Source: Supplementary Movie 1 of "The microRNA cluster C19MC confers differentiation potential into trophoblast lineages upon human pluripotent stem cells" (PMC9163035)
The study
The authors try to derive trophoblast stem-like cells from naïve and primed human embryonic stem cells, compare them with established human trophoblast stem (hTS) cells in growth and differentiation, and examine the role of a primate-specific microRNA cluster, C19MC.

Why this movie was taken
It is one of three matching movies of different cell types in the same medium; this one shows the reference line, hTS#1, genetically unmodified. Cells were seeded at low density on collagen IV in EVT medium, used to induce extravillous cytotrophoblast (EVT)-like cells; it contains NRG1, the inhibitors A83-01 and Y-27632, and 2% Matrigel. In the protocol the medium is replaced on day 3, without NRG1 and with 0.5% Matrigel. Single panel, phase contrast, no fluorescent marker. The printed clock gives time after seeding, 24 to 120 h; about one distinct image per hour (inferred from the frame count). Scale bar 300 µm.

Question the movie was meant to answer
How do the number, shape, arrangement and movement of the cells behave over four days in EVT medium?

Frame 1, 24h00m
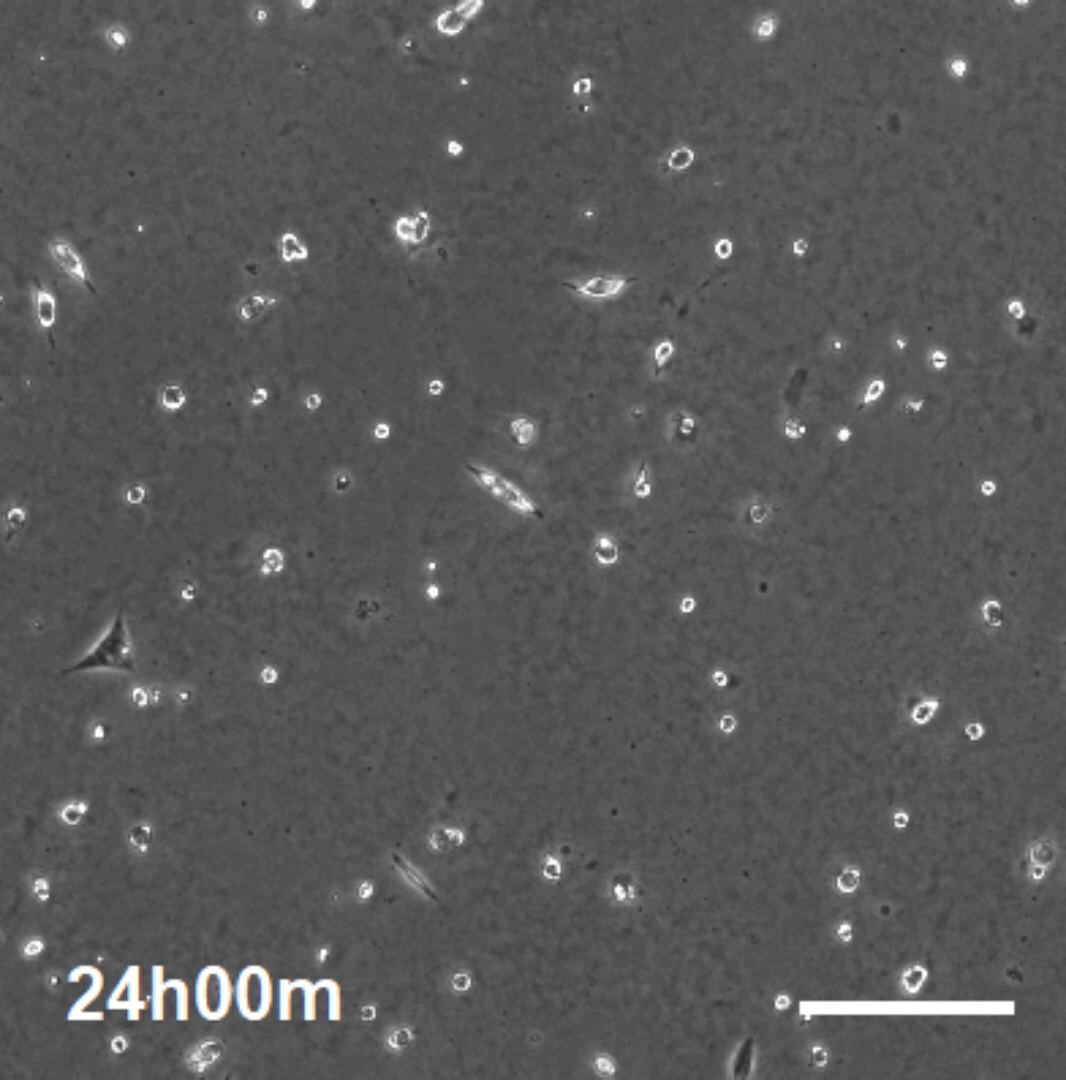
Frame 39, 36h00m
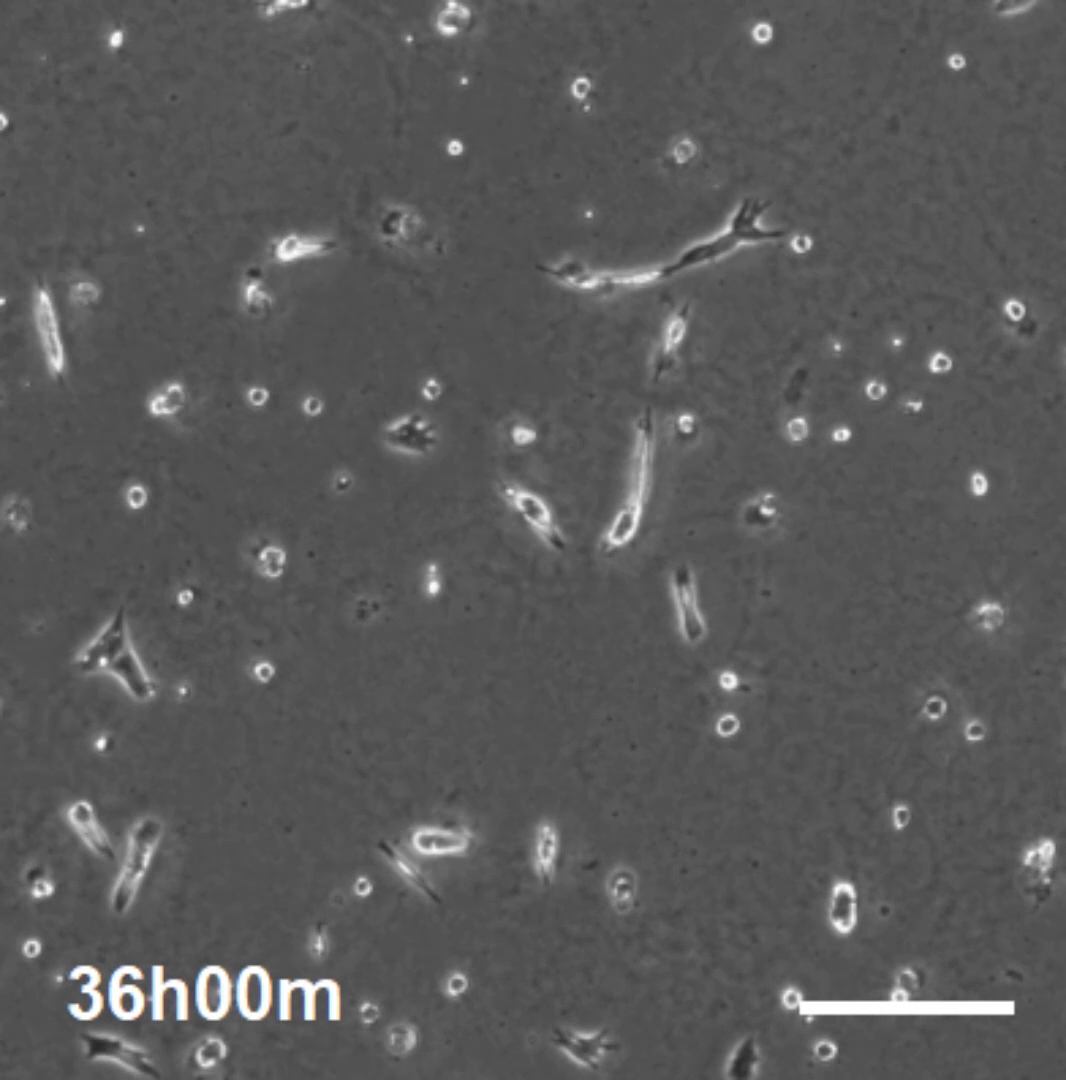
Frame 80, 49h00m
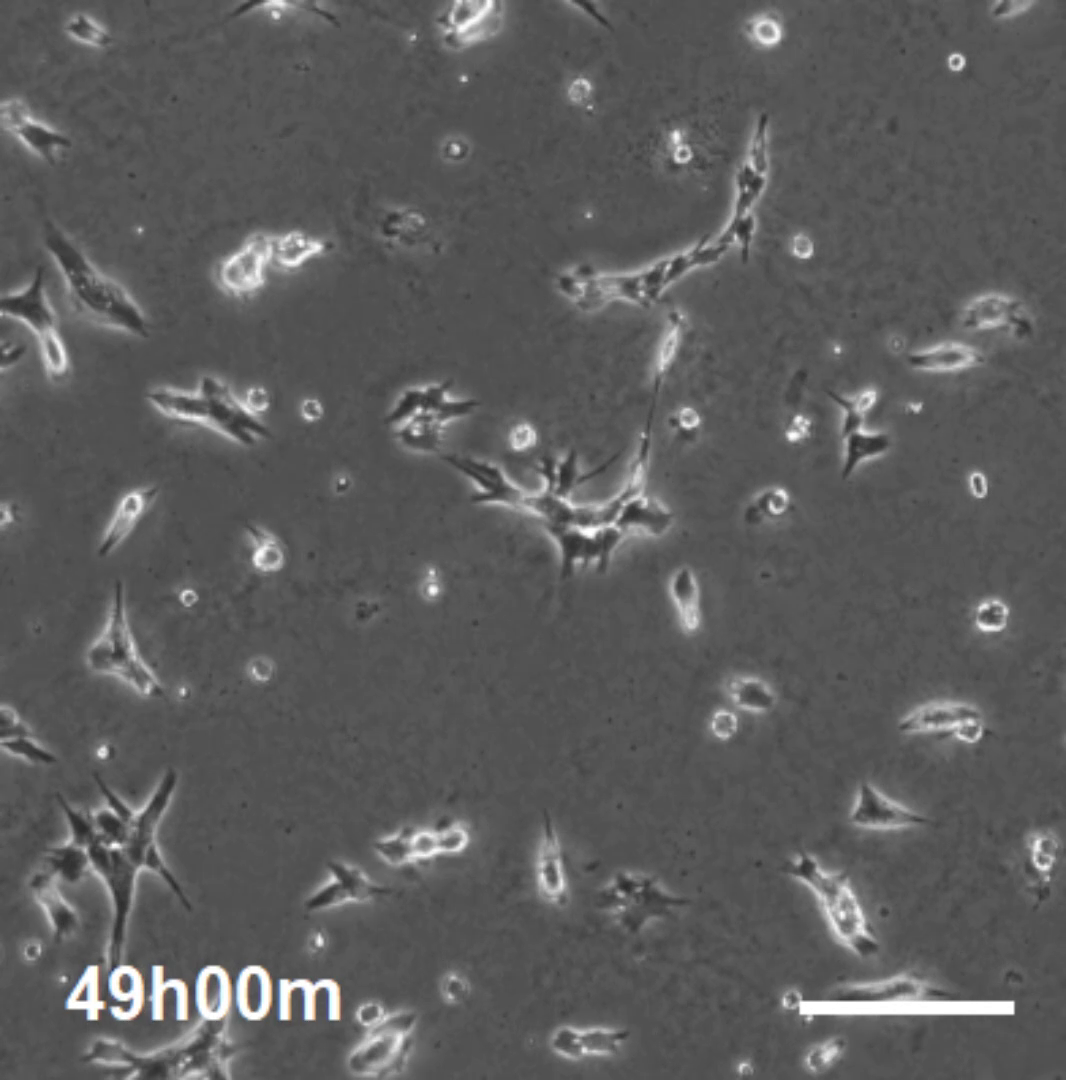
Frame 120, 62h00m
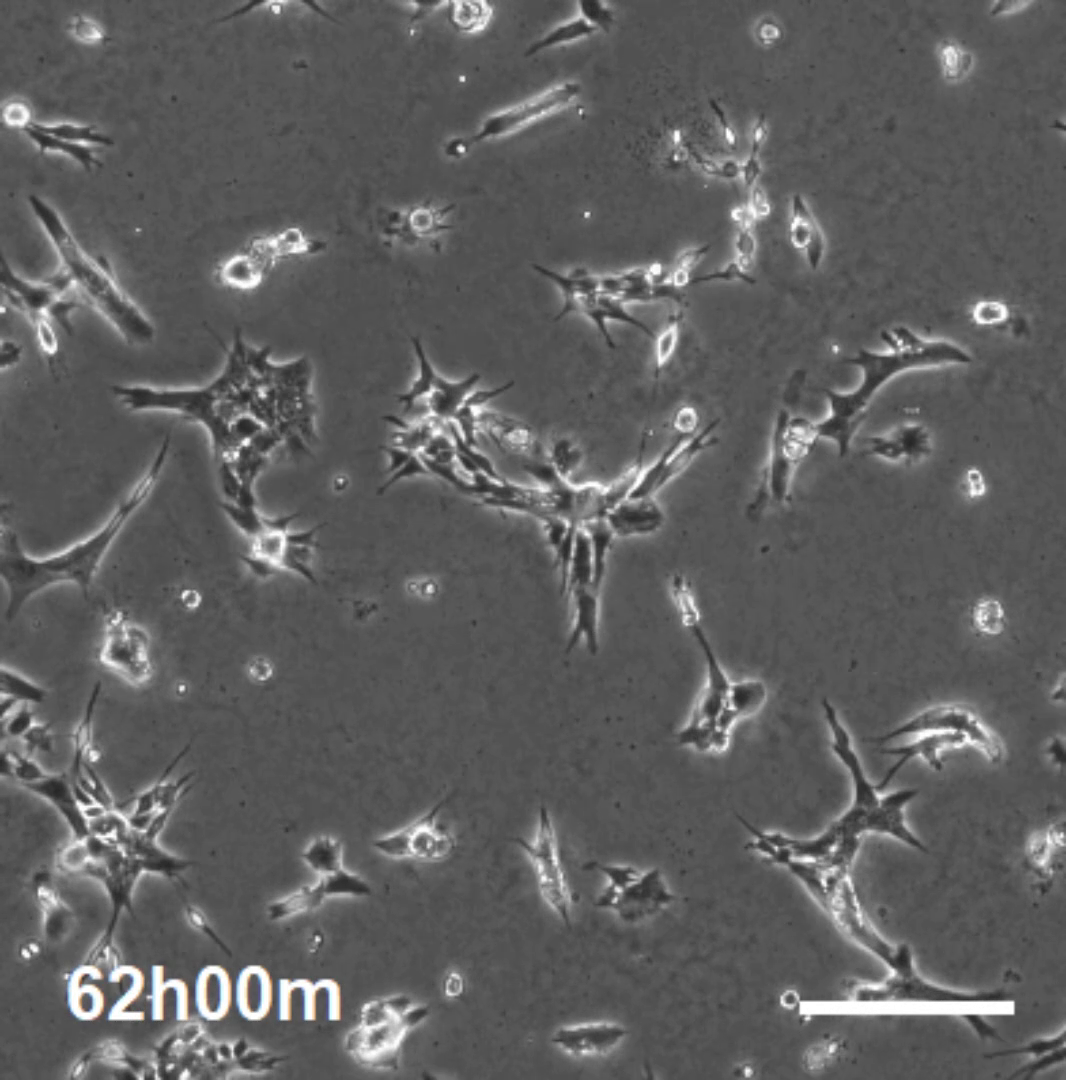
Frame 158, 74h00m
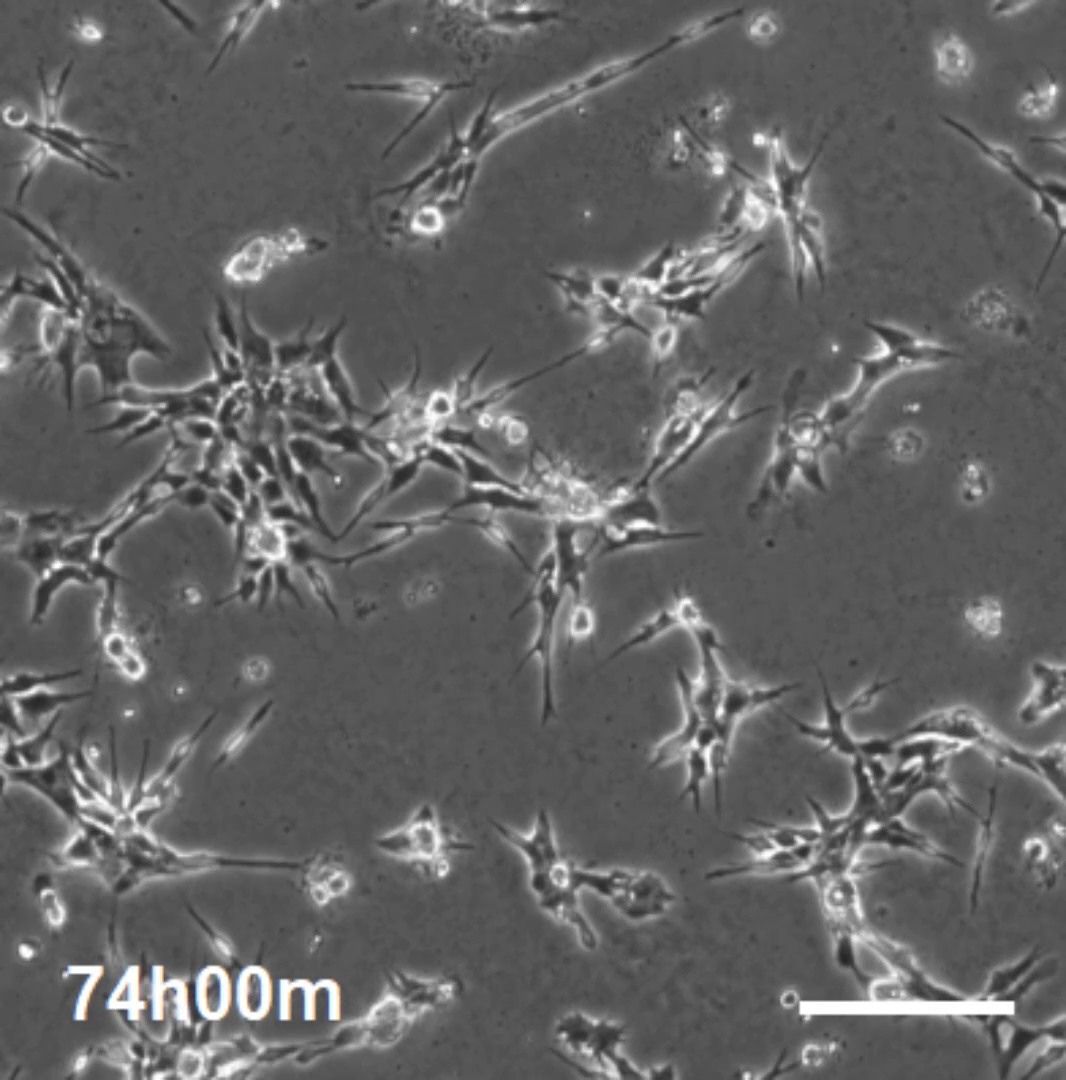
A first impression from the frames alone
The giant round cell appears at a flat, seemingly dead granular body. Frames: a body at this site flattens at about 29-32 h, then looks like a dark, granular, almost motionless remnant until about 56 h. At 59-64 h a round centre with radiating spikes appears on it. By 67-70 h a smooth bright ball sits there with dark granular residue beside it, and this becomes the cell that stays round and enlarges to 120 h. My notes began the story at 66 h. Inference: an apparently dead cell may have been quiescent and then rounded, leaving retraction fibres and residue, or a hidden cell emerged from or landed on a corpse. Entry into mitosis followed by arrest is another possibility.

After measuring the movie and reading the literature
Faint, debris-like body becomes a round cell
In one case, a faint granular body that looked like debris for about 20 hours brightened where it lay, put out spikes and became a large round cell, probably a live cell that woke late beside a dead neighbour.

Whether the faint body was alive cannot be tested: there is no viability or nuclear label and one image an hour. A comparison of its texture with live and dead bodies gave no output, and the raw values do not separate them. What follows concerns one event.

The first reader saw a long-lived, enlarging round trophoblast cell arise at a dead-looking granular site. This is broadly right, but the site holds two objects. At 24 h two cells sit side by side. The left one dims around 34 h and becomes a dark patch that hardly changes for 40 h (correlation 0.96-0.99); it is plausibly dead. The right one fades into a faint granular disc at 34-54 h, which changes by 6-16 grey levels an hour, against 1-2 for background. From 55 h it brightens in place and by 60 h is a ring. Dark spikes then extend from about 24 to 58 µm from its centre by 66 h, more like protrusions than fibres left by a shrinking cell, although halo contrast may exaggerate this. The 'residue' is mostly the older left patch. The ball grows from about 40 to 65 µm, halo included, without dividing.

A landing cell is less likely but not excluded. No floater is seen and no second disc remains. Against this, the disc is blurry before it sharpens and its pattern correlation dips at 54-56 and 59-60 h. The arrival search (0, 0 and 2 in Movies 1, 2 and 3) could not score a landing on an occupied site.

Late awakening in the looser sense recurs. Of round bodies stationary at 28-48 h, 2 of 15 in this movie, 3 of 10 in Movie 2 and 1 of 22 displayed in Movie 3 later spread, the last weakly. But the five clear cases were brighter while dormant and spread out; the target was fainter and stayed round. Among faint static sites, only the target revived: 1 of 10 in this movie and 0 of 14 in each of the others, many of them debris. Movie 3 bodies with similar texture change did not spread.

The best reading is a late-waking live cell beside a dead neighbour, about 70%. Cause, cell-in-cell escape and recovery from near-death are untested. Mitotic arrest is poorly supported, as no large spread cell came before.

The paper's only figure from these movies, Fig. 2b, shows 24, 72 and 120 h and does not mark the cell. The nearest opened paper describes blebbing embryonic stem cells that later attach, within minutes to hours. What remains new is one slower trophoblast example that did not spread.

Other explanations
(a) A floating cell settled on the site (about 12%). FOR: the disc is a blurry dome at 56-58 h before sharpening; its mean jumps at 55 h with an hourly change of 21, and patch correlation dips at 54-56 and 59-60 h. AGAINST: no floater is visible nearby at 51-58 h, the place matches the old disc and no separate disc remains. The search for arrivals on empty ground found 0 in Movie 1, 0 in Movie 2 and 2 in Movie 3, both transient specks; it cannot score a landing on an occupied site.
(b) A living cell emerged from within or beneath a dead one (about 10%). FOR: at 30-35 h the left body looks like a crescent against the right ring. AGAINST: both are visible side by side. Untestable without a label or depth.
(c) Recovery from a dying state, anastasis-like (about 6%). FOR: about 20 h with little phase contrast. AGAINST: no death marker; a ring that later spread also became granular and dimmer without vanishing.
(d) Mitotic rounding then arrest (about 2%). AGAINST: no large spread body preceded the ball, brightening took about 10 h, no division by 120 h. Spikes lengthen outward, unlike retraction fibres, but brightening halo contrast could exaggerate this.
(e) Focus or drift artefact: rejected; the adjacent patch is unchanged while the disc changes.

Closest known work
Nearest: PMC6414319 (opened). Dissociated hES cells bleb dynamically before attaching, and attach and spread when blebbing stops; dynamic blebs are phase-dark, apoptotic blebs bright. SAME: a live, round, unspread cell that can be mistaken for a dying one and later activates. DIFFERENT: hES cells, minutes to hours. Left as new: one hTS cell faint until about 55 h after seeding that ends round and enlarged; blebbing was not demonstrated here.
PMC6170572 (opened): anastasis after induced apoptosis, with markers; none here.
PMC8446284 (opened): three hTS lines showed no rise in hyperdiploid cells after EVT differentiation, so size is weak evidence for polyploidy.
PMC4585647 (opened): survival and behaviour of single pluripotent cells at low density; no such dormancy in the passages read.
PMC10907354 (abstract only): entosis, crescent outer cell around an inner cell.

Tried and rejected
Hough tracking of the disc was too noisy to prove sub-cell position. Threshold segmentation of the ball merged with neighbours after about 80 h; radial profiles replaced it. The survey of faint static sites found mostly debris and no second revival; looser surveys followed. Texture change as a sign of life was rejected: similar values occur in Movie 3 bodies that did not spread, and its normalised version gave no output. Searches on cysts/vacuoles and late hTS attachment found no match.

